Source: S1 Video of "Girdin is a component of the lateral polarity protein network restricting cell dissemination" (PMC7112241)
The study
The authors examine what Girdin does in epithelial cells, using Drosophila embryos and human Caco-2 colon carcinoma cells. In 3D culture, Caco-2 cells grow as multicellular cysts, typically a single layer of cells around a central fluid-filled space (lumen). The authors compare control cysts with cysts in which human GIRDIN is knocked down by shRNA.

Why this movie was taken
It is the control for the time-lapse series. The caption calls the cyst wild type; the main text describes the controls as expressing a scrambled shRNA, so the exact control is not certain. Cells were grown for 7 days in Geltrex-containing medium before filming. The frames look like greyscale transmitted light, with no fluorescent marker; the microscope was a Zeiss LSM700 with a 20x objective. Single panel, one image every 20 min for 26 h at 37°C; the clock at top left reads hours:minutes. No scale bar is shown in the frames. Other structures are partly visible at the edges of the field.

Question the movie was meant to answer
How do the shape of a control cyst and the arrangement of its cells behave over about a day?

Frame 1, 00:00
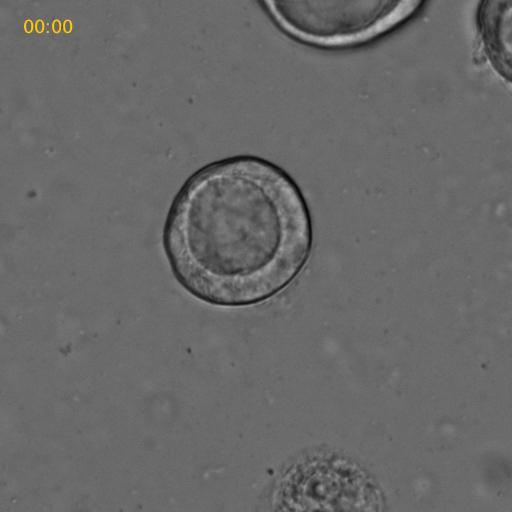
A Caco-2 cyst is a small closed epithelium: polarised cells stand side by side with their basal surfaces toward the surrounding Geltrex matrix and their apical surfaces toward a shared lumen. In cysts like this, tight junctions seal the cells together, ion transport draws water into the lumen, and cadherin junctions coupled to cortical actomyosin let the wall bear the resulting pressure. Dividing cells normally orient their spindles so that both daughters stay in the layer. Girdin is an actin-binding protein linked in other work to polarity and cell-cell adhesion, so the control asks how steadily an epithelium that still has it keeps its shape and its cells together.

After 7 days of growth, this cyst has already organised around one large lumen, which spans roughly two thirds of its diameter. Its wall is continuous and consistent with a single cell layer, though individual borders are not resolved without a marker. The wall is thinner on one flank than on the opposite side, so cell height probably varies, or the lumen sits off-centre in this optical plane. The smooth, nearly round outer contour, with only shallow flattening, suggests balanced tension, and no cells are protruding or detaching. The mottling across the lumen probably comes from cells above or below focus.

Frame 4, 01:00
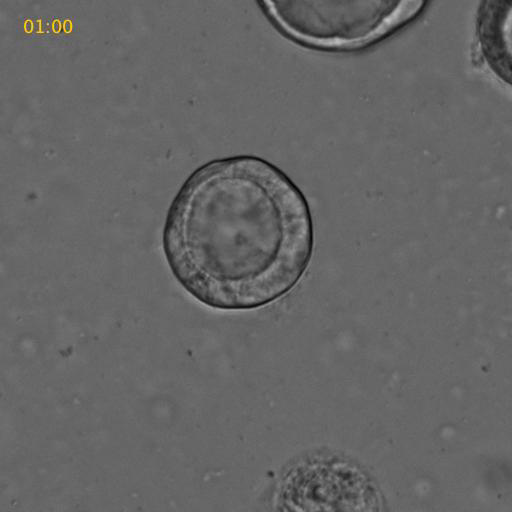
The epithelium holds its architecture while its cells make small adjustments within the wall. The single lumen stays closed and nearly the same size, and the wall remains unbroken, so the seal and the balance between fluid pressure and wall tension appear to be maintained. Any widening of the cyst is only a few percent, too little to separate fluid uptake or growth from a slight change in focal plane.

The basal outline is less even. A shallow notch appears on the thin-walled flank within 20 minutes and persists, leaving the contour slightly faceted. Neighbouring cells there may be bulging or contracting differently, as actomyosin tension and cell packing shift locally. Further along that side, the wall becomes coarser and more granular by the end of the hour, probably because cell contents or whole cells moved through the optical plane, although focus may contribute. No division figure or escaping cell can be identified.

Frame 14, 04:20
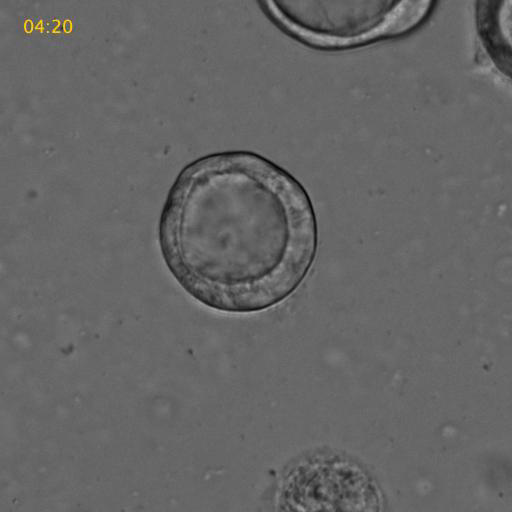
The cyst is now inflating, and its lumen accounts for most of the change. Over these 3 h 20 min the lumen widens by roughly 10% and the whole cyst by about 5%, fairly gradually, while the wall stays about as thick or becomes slightly thinner. That pattern suggests fluid accumulation: ion transport into the sealed lumen probably draws water after it, and the surrounding cells stretch or rearrange to cover a larger surface. Cell growth may contribute. A focal shift toward the equator remains possible, but the steady trend makes the early widening look more like real expansion.

The epithelium accommodates this without opening. Its apical border stays continuous, and its junctions evidently hold. On the thin-walled flank, the basal notch changes shape and position, becoming low facets rather than deepening, and a slight bulge on the opposite side at 02:00 soon relaxes. Local tension is therefore probably being redistributed among cells that remain in the wall. The apical surface is also a little less round beside the faceted region.

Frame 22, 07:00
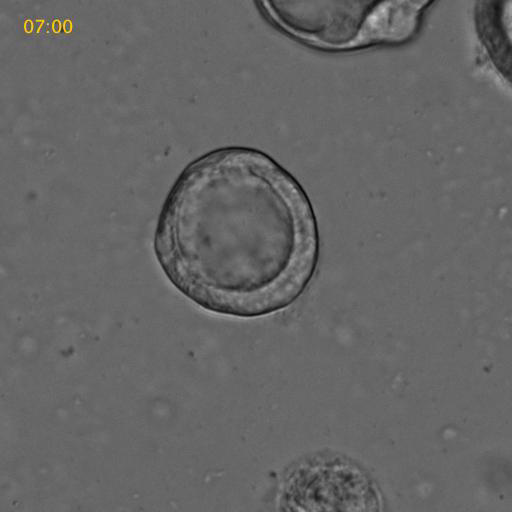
The cyst keeps inflating without losing its seal. Over 2 h 40 min it widens by about another 4%, and the lumen expands at least as much across the clearly focused region. The initially thicker side of the wall thins by roughly a tenth, so its cells are probably flattening as fluid pressure stretches them, making the wall more even in height.

Tension is not uniform. From about 05:20 the thin-walled flank draws out into a blunt basal corner between flatter stretches, and this persists to 07:00. Cells at the corner may be bulging or more compliant, while neighbours are held flatter by actomyosin or the matrix. The apical border beside it, already doubled in places before 04:20, stays doubled and grows grainier, probably because cells above or below focus overlap it; a second layer cannot be excluded, but no cell is seen leaving.

The partly visible neighbouring cyst changes faster. Its wall is already thick and bulging on one side at 04:20; between 06:20 and 07:00 that stretch bunches into a thick mass that bulges further outward while its lumen border folds inward. Local contraction or partial pressure loss could explain this, but its full outline is out of view.

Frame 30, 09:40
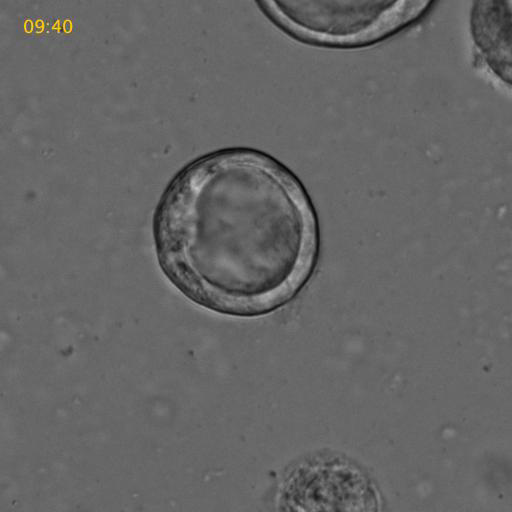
The cyst completes its inflation and then redistributes its wall. It widens by a further 3% or so up to about 08:40, when it is roughly 14% wider than at the start, so net fluid gain continues well past 07:00. By 09:40 it has narrowed again by nearly 2%, mostly in the last 20 minutes.

The originally thicker side keeps thinning, by about a third, as its cells probably flatten further. The opposite, once-thin flank changes little until about 08:40, then thickens rapidly by 09:40 to more than twice the height of the other side. Its cells push the apical border inward while the basal corner relaxes into a rounder contour, which suggests local shortening and heightening through actomyosin contraction, or crowding. Because the narrowing comes with this thickening, contraction may have forced out a little fluid, although a change of shape out of plane would also narrow the section. The wall's texture does not travel around the cyst, so turning within the plane is an unlikely cause; cells bulging or rolling in from another depth could look similar. The coarse, irregular apical edge does not resolve a division or a second layer.

The neighbouring cyst smooths its bunched wall into an even arc by about 08:20. At 08:00 its basal outline is briefly interrupted over the bunched stretch, and a small pale body appears just outside it and stays there. Its deformation was therefore reversible, but it probably shed some material or a fragment of a bleb on the way.

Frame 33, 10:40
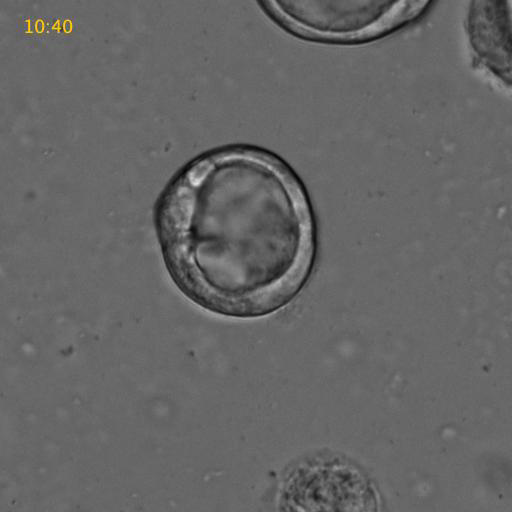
The thickened flank now begins to buckle. By 10:00 its coarse apical edge has sharpened into a continuous border, so the earlier graininess probably came partly from cells overlapping in depth. A crease extends from that border into the lumen view, then darkens, and by 10:40 the apical surface is indented to a cusp at its base. The blunt basal corner returns, with a flat to slightly concave stretch beside it at about the level of the crease. Cells there are probably contracting and folding the wall inward, most strongly in the last 20 minutes.

The cyst narrows slightly along the crease and lengthens across it, while the lumen keeps nearly the same area, so the frames show deformation without clear fluid loss. A small leak or an out-of-focus fold remains possible.

Nearby, a bright, clear, rounded compartment becomes distinct within the wall. It may be a rounded cell or a vacuole; no chromosomes or expulsion identify it as mitotic or dying.

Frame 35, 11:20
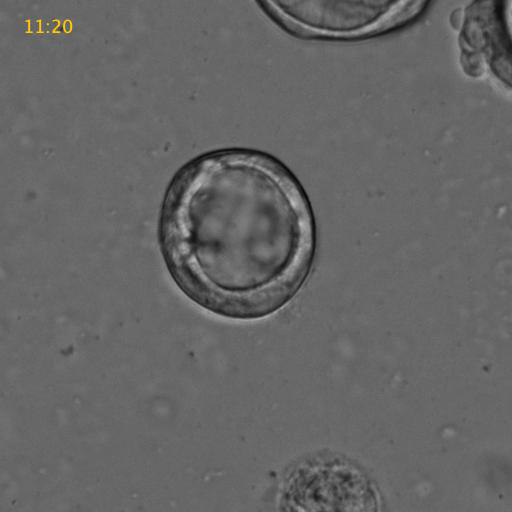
The buckled flank is relaxing, so the fold did not progress to rupture or collapse. By 11:00 the blunt basal corner has rounded off, and by 11:20 the apical border above the crease bows outward again, making the lumen rounder. The cells there have probably eased their contraction or shared the tension with neighbours. A small cusp persists at the base of the crease, beside a bright round body of unknown identity.

The cyst narrows by about 4% while the wall away from the fold becomes a little taller on its lower side. This would fit mild contraction or slight fluid loss, but a change in the plane through a rotating cyst could do the same.

The clear compartment flattens into a bright band along the apical side, which argues against a persistently rounded cell without excluding division or a vacuole.

A different neighbouring cyst, at the field edge, abruptly displays several rounded lobes on its outer surface between 11:00 and 11:20. They may be large blebs or displaced cells; nothing similar leaves the central cyst.

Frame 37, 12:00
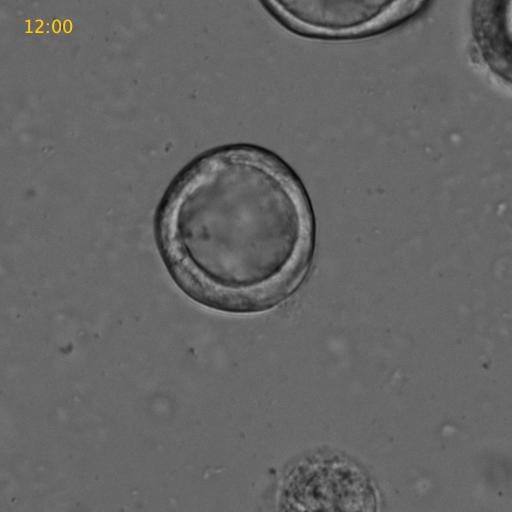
The epithelium finishes undoing its fold and spreads that flank back out. The thickened wall beside the crease thins by roughly a fifth, its apical border moves outward, and the lumen widens by about 10% along that axis, becoming nearly circular. The crease shrinks to small dark specks and a slight cusp. Cells there are probably relaxing their actomyosin contraction while lumen pressure, still held by intact junctions, pushes them outward. The cyst regains most of the width it had just lost, so much of that narrowing was reversible. It shortens slightly along the other axis, however, and its cross-section as a whole stays about as small as at 11:20. A small fluid loss during the folding, or a slightly different optical plane, is therefore still possible.

As the lumen rounds, the blunt basal corner re-forms by 12:00. On the opposite lower side, a short stretch flattens and shows a doubled outer edge, perhaps cells overlapping in depth or a local basal contraction.

The lobes on the edge cyst shrink by 11:40 and are almost gone by 12:00. This favours retracting blebs over displaced cells, although they may have left focus.

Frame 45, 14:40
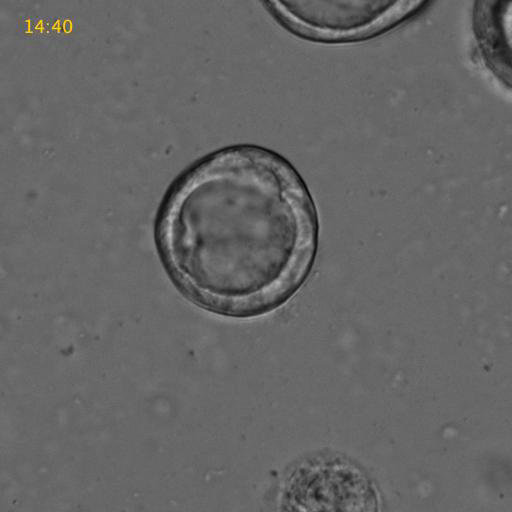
The epithelium first keeps stretching, then abruptly buckles at a new site. Until 14:20 the lumen stays large and the once-creased flank thins further, consistent with cells flattening under fluid pressure, while the flattened, doubled basal edge on the lower side smooths out. Between 14:20 and 14:40, the upper wall roughly doubles in apparent height and its apical border moves inward, cutting the lumen by about a tenth along that axis. A thin line resembling the former apical border persists within the thickened region and ends at a cusp, so the wall has probably folded or cells have overlapped in depth, rather than every cell becoming taller. Actomyosin contraction could drive this; a brief pressure loss is possible, although the cyst remains slightly wider than at 12:00.

On the old crease flank, a bright curved edge reappears at 13:00 and becomes a compact body against a doubled apical border. The earlier fold was therefore probably not fully undone, with part remaining out of focus. No cell leaves the cyst.

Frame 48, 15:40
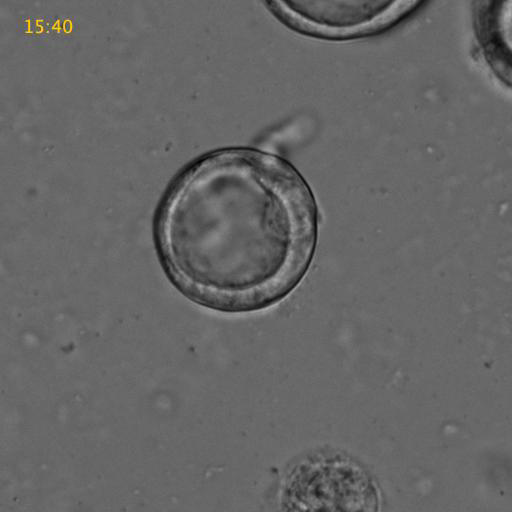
The wall stays folded for about 40 minutes, then something emerges from its basal side at the same site. Through 15:20 the thickened stretch remains tall and its crease extends into the lumen view, bounding a granular patch, probably overlapping cells. Between 15:20 and 15:40 that stretch thins, and a blurred, elongated body projects into the matrix from a bright spot on the outer surface, reaching roughly a third of the cyst's diameter.

This could be lumen fluid or debris forced through a brief breach, a large bleb, or an extruded cell; a passing cell or debris out of focus is also possible. The cyst shortens by about 4% over the hour, with over half of that in the last 20 minutes, and becomes nearly circular, consistent with modest pressure relief. Its mean diameter falls by only about 1% and the lumen remains open and about as large, so any leak was small or quickly resealed.

Meanwhile the old crease flank loses its bright body and regains a smooth apical border by 15:20, so its cells have probably flattened out again.

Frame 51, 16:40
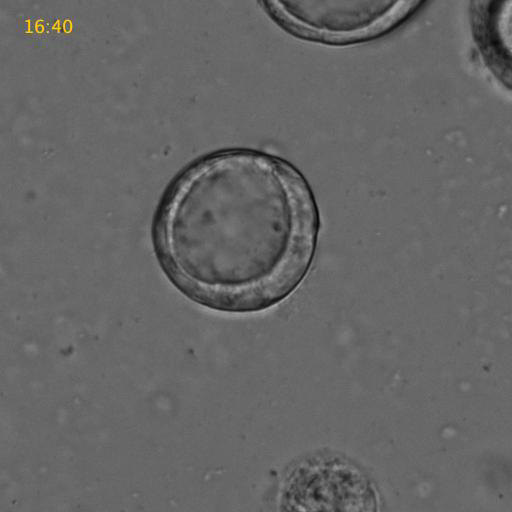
The epithelium has evidently restored its seal, and the fold that preceded the basal outburst is now resolving. The projecting body breaks into two faint patches by 16:00 and is gone by 16:20, leaving only a small cap on the basal surface. Such rapid loss favours dispersing fluid and debris or a retracting bleb over an intact extruded cell, though drift out of focus remains possible. The cyst keeps its diameter within about 1–2% and its lumen stays open, so no continuing leak is evident.

The upper wall thins as its apical border moves back outward, while the lower wall becomes roughly a fifth taller. Cells at the old fold have probably relaxed and flattened under lumen pressure as others shortened laterally, although cyst rotation could also redistribute apparent height. The remaining crease sharpens at 16:00, then gives way to a smooth apical border by 16:20, with a dark speck beside it, perhaps luminal debris. A small basal point persists on that flank, so local tension is still uneven.

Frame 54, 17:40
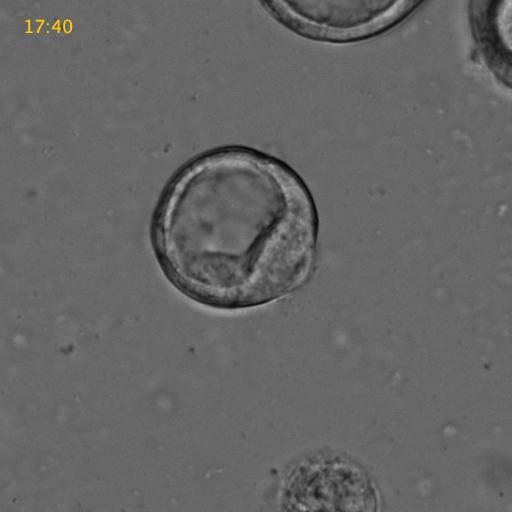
The epithelium buckles again, this time along the lower flank beside the persistent basal point, and faster than before. Little changes until 17:00. By 17:20 a sharp notch opens at that point, the neighbouring wall bulges beneath it, and its apical border flattens. By 17:40 that stretch has grown to at least one and a half times its earlier height and pushes into the lumen, ending at a deep cusp. The notch has closed, leaving a flatter, fainter basal outline.

The basal change appears before the deep apical fold, so a local change in basal tension or attachment may have released the buckle, with actomyosin contraction driving it inward. A granular patch beside the cusp, bordered by a second edge, is probably folded wall overlapping in depth rather than new cells or a true second layer.

The outer diameter stays within about 1% although the lumen shrinks in this plane. Fluid may have shifted out of plane or leaked slightly through the notch, but no material is seen escaping. The opposite wall barely changes, which argues against whole-cyst collapse or simple rotation.

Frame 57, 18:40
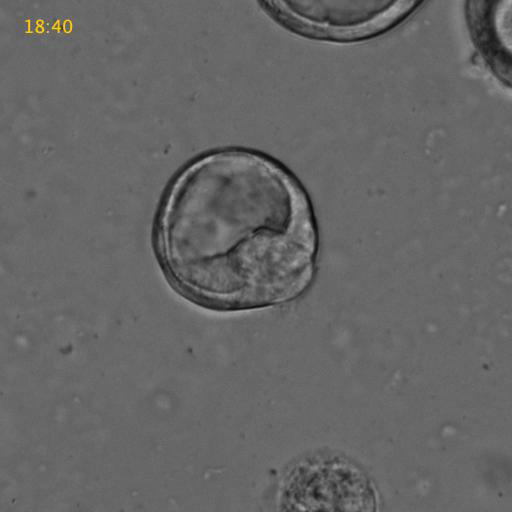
The epithelium keeps folding inward, and the buckled stretch gathers into a compact mound. By 18:00 the deep apical cusp has been bridged, and the mound's border climbs into the lumen. By 18:40 the mound is rounder, with a sharp new cusp where it meets the thinner upper flank. The basal notch reopens alongside while the lower outline stays flat, so the apical and basal surfaces are deforming together. Actomyosin contraction is probably drawing these cells inward and together, although passive buckling or cells rolling in from another plane could look similar.

The outer diameter again holds within about 1%, and the wall far from the mound, especially across the top, thins markedly as its apical border moves outward. Trapped fluid displaced by the mound may be stretching those cells, which argues against a large leak. The old apical border still runs as a fine arc beneath the granular patch, supporting folded wall overlapping the lumen in depth rather than new cells filling it. No cell is seen leaving the wall.

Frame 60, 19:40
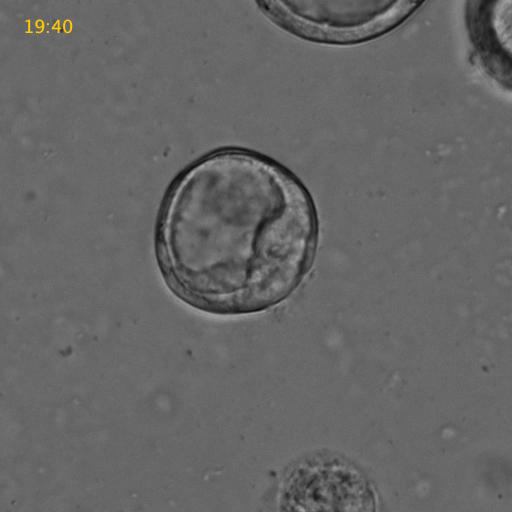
The epithelium is starting to unfold the mound, first on its basal side and then on its apical side. By 19:00 the basal notch closes, and the flat stretch below it rounds out over the hour, so basal tension or attachment there has probably recovered. The sharp apical cusp softens into a smooth curve by 19:20. In the last 20 minutes the mound's steep, sharp border swings back toward the flank, leaving only a faint granular overlap over the lower lumen, where the old apical arc is still visible.

The wall above the mound thickens as this happens, so its cells may be redistributing along the flank as contraction eases and lumen pressure pushes them outward. Rotation of the folded cyst could contribute. The cyst narrows by about 2% and lengthens by a similar amount, so there is no sign of major fluid loss.

A curled structure and a second inner edge near the basal surface appear within the mound at 19:40. They may be folded cell borders or a vacuole, but neither identifies division, death or a true second layer.

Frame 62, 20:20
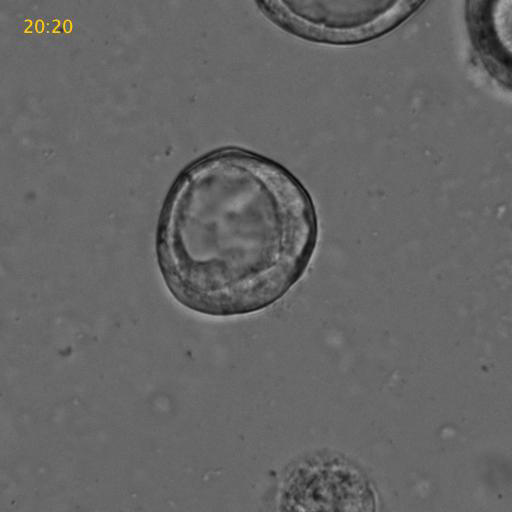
The epithelium completes the unfolding of its mound, mostly in the first 20 minutes, and spreads the gathered cells along the flank. By 20:00 the apical indentation has become a nearly smooth curve with one small nick, and by 20:20 that nick is gone and the border bows outward. The wall above the former mound has meanwhile thickened, narrowing the upper lumen by about a tenth. Easing actomyosin contraction and lumen pressure probably redistribute the cells, although rotation could contribute. The curled structure is gone by 20:00, which favours a transient fold or vacuole.

Tension now shifts to the basal side. The lower flank flattens, the top draws into a blunt corner, and by 20:20 a dark, scalloped inner contour lines the basal edge beside the old mound. This may be local basal contraction or overlapping cells. The granular patch persists over the lower lumen, so some folded wall probably remains out of plane. Outer diameters stay within about 2%, with no sign of a large leak.

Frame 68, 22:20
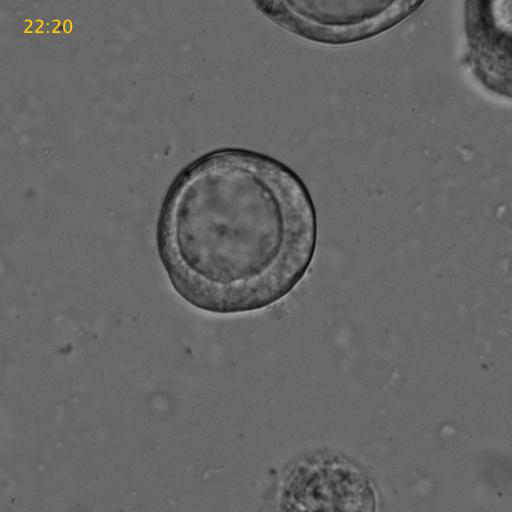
The epithelium resolves its remaining fold and settles into a smooth, single-lumen shell. Most of the change comes in the first 40 minutes: by 20:40 the dark scalloping along the basal edge is gone and the granular patch over the lower lumen loses its sharp border. By 21:00 the apical surface forms a nearly continuous, round outline. Cells overlapping in depth have probably spread back into the wall as contraction eased, which fits the patch being a fold rather than a lasting second layer, although some of it could have left the focal plane.

From then on the lumen barely changes, so pressure and wall tension appear balanced again. The cyst shortens by only 2–3%, and the flank that carried the mound stays nearly twice as tall as the opposite one, so cells have not redistributed evenly. A shallow basal notch deepens on the lower thin side by 22:00–22:20, showing local tension persists.

The neighbouring cyst at the field edge gains a thick granular mass against its shrinking lumen from about 21:20, probably its own fold.

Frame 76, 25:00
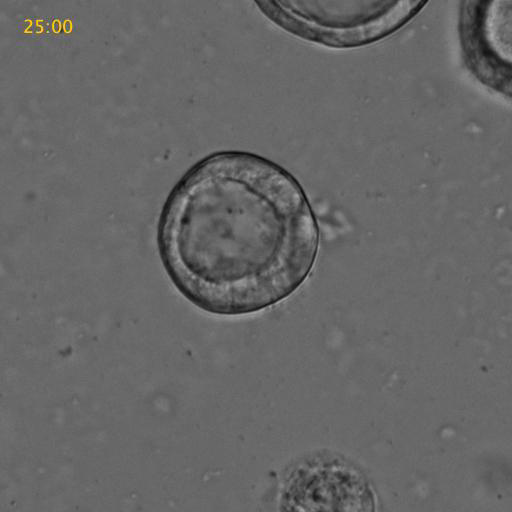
The epithelium keeps its smooth shell until about 23:20, then deforms again on its thick flank. By 23:40 the apical border there is kinked beside a blunt basal corner. By 24:00 a rounded swelling overlaps the lumen, and blurred, finger-like material projects from the basal side of the same region. It changes from an oblique finger to a straight one to a branched tuft by 25:00, while a bright, lens-shaped compartment sits in the wall at its base.

The timing links wall deformation to the outgrowth, as at 15:40. Local contraction may squeeze out a bleb or fluid, or a cell may extend protrusions into the matrix. Its persistence and changing shape argue against a single fluid jet or rigid debris, but a motile cell out of focus remains possible. The lumen shortens by about 10% as the upper wall thickens, yet the outer diameter holds within 1–2%, so no large leak is evident.

The edge cyst puts out lobes at 23:20 that are gone by 23:40, so brief outgrowths are not unique to this cyst.

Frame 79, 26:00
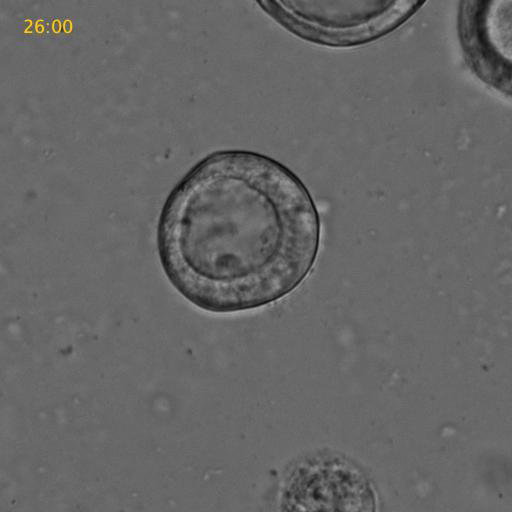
The epithelium ends the day by withdrawing or losing its outgrowth and smoothing the deformed flank, as it did after the 15:40 outburst. By 25:20 the branched tuft has shrunk to short stubs, and by 26:00 only a small basal nub remains. At 25:40 a blurred round patch lies free in the matrix beyond the nub, about a quarter of a cyst diameter away, and it has faded by 26:00. Some material may therefore have detached and dispersed while the rest retracted, although a speck drifting past out of focus is possible. The kinked apical border becomes a smooth arc over the same period, and the lens-shaped compartment fades, so local contraction has probably eased.

The thick flank grows taller by roughly a tenth as the lumen narrows by about 5%, yet the outer diameter stays within 1–2%, suggesting cell redistribution or slight rotation out of plane rather than a large leak. A dark, rounded body sharpens inside the lower lumen, perhaps shed material or a cell from another depth. The upper thin flank flattens basally.

Over 26 h, this control cyst repeatedly buckles and recovers while keeping one main lumen and a coherent wall. It is mechanically active, but its architecture is resilient.

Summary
The cyst is a sealed epithelium in which luminal fluid pressure, probably set by ion and water transport, is balanced by junctions and cortical actomyosin in the wall. It inflated until about 08:40, when it was roughly 14% wider than at the start: the lumen widened more than the whole cyst while part of the wall thinned, consistent with cells stretching around accumulating fluid. Outer diameter then drifted down by about 5% over the rest of the day while the wall kept deforming. One flank thickened by 09:40, creased by 10:40 and relaxed by 12:00. Another stretch buckled at 14:40, and a blurred body projected from its basal side at 15:40, gone by 16:20. The largest fold began at 17:20–17:40, pushed a mound into the lumen by 18:40 and had smoothed by 21:00. A second basal outgrowth appeared by 24:00 and had largely gone by 26:00. Local contraction, relaxation and refilling probably drove these cycles. Turning within the plane is not seen; rolling out of plane and focus may contribute. The cyst ended roughly 8% wider than it began, with one main lumen.

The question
The movie answers the shape question clearly for this cyst and the cell-arrangement question only partly. The outline stays nearly round and the wall coherent at 00:00, 09:40, 15:40, 19:40 and 26:00, even though the apical surface folds strongly around 18:40–19:40. Shape is therefore maintained by recovery rather than stillness. Cells appear to stay together around one lumen, and no cell is seen leaving for certain, but the bodies at 15:40 and 24:00–25:40 remain unidentified. In the paper's knockdown movies, by contrast, cells, clusters or debris lie outside the cysts and remain there at the end; one of them also shows blurred fingers much like those here. So the difference may lie in whether material stays out, more than in whether the surface bulges. Without border or nuclear markers, individual rearrangements, divisions and brief multilayering cannot be resolved, and a few cysts cannot establish what Girdin contributes.

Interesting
1. The basal outgrowths at 15:40 and 24:00 both emerged where the wall was deforming. The neighbours do something similar: one shed a small body from its bunched wall at 08:00, and the edge cyst put out lobes at 11:20 and 23:20, after granular masses had built up in its wall, and then flattened. Contraction might squeeze out blebs or lumen fluid. Confidence in the association is moderate, with five events in three cysts; confidence in the mechanism is low. Membrane and F-actin reporters with a luminal dextran would separate blebs, cells and leaks.

2. At 17:20 a basal notch opened before the deep apical fold of 17:40, so altered basal tension or attachment may start buckling. Confidence is low to moderate, given one optical plane and 20-minute sampling. Faster 3D imaging of myosin and integrin, with local laser cuts or myosin inhibition, would test this.

3. The decline in size includes steps of only 1–1.5% in diameter within 20 minutes, around 09:40, 11:20, 15:40 and 20:20, each during a wall deformation. Pancreas organoids can inflate and then collapse to about their starting size, which has been modelled as rupture with fluid outflow (PMC7903752); this cyst never does that. Small leaks that reseal quickly would fit, but so would shape changes out of plane, so confidence is low. By the end the lumen is close to its starting size inside a larger cyst, which could also reflect wall growth or redistribution. Nuclear tracking, 3D lumen and wall volumes, and a luminal dye would distinguish them.

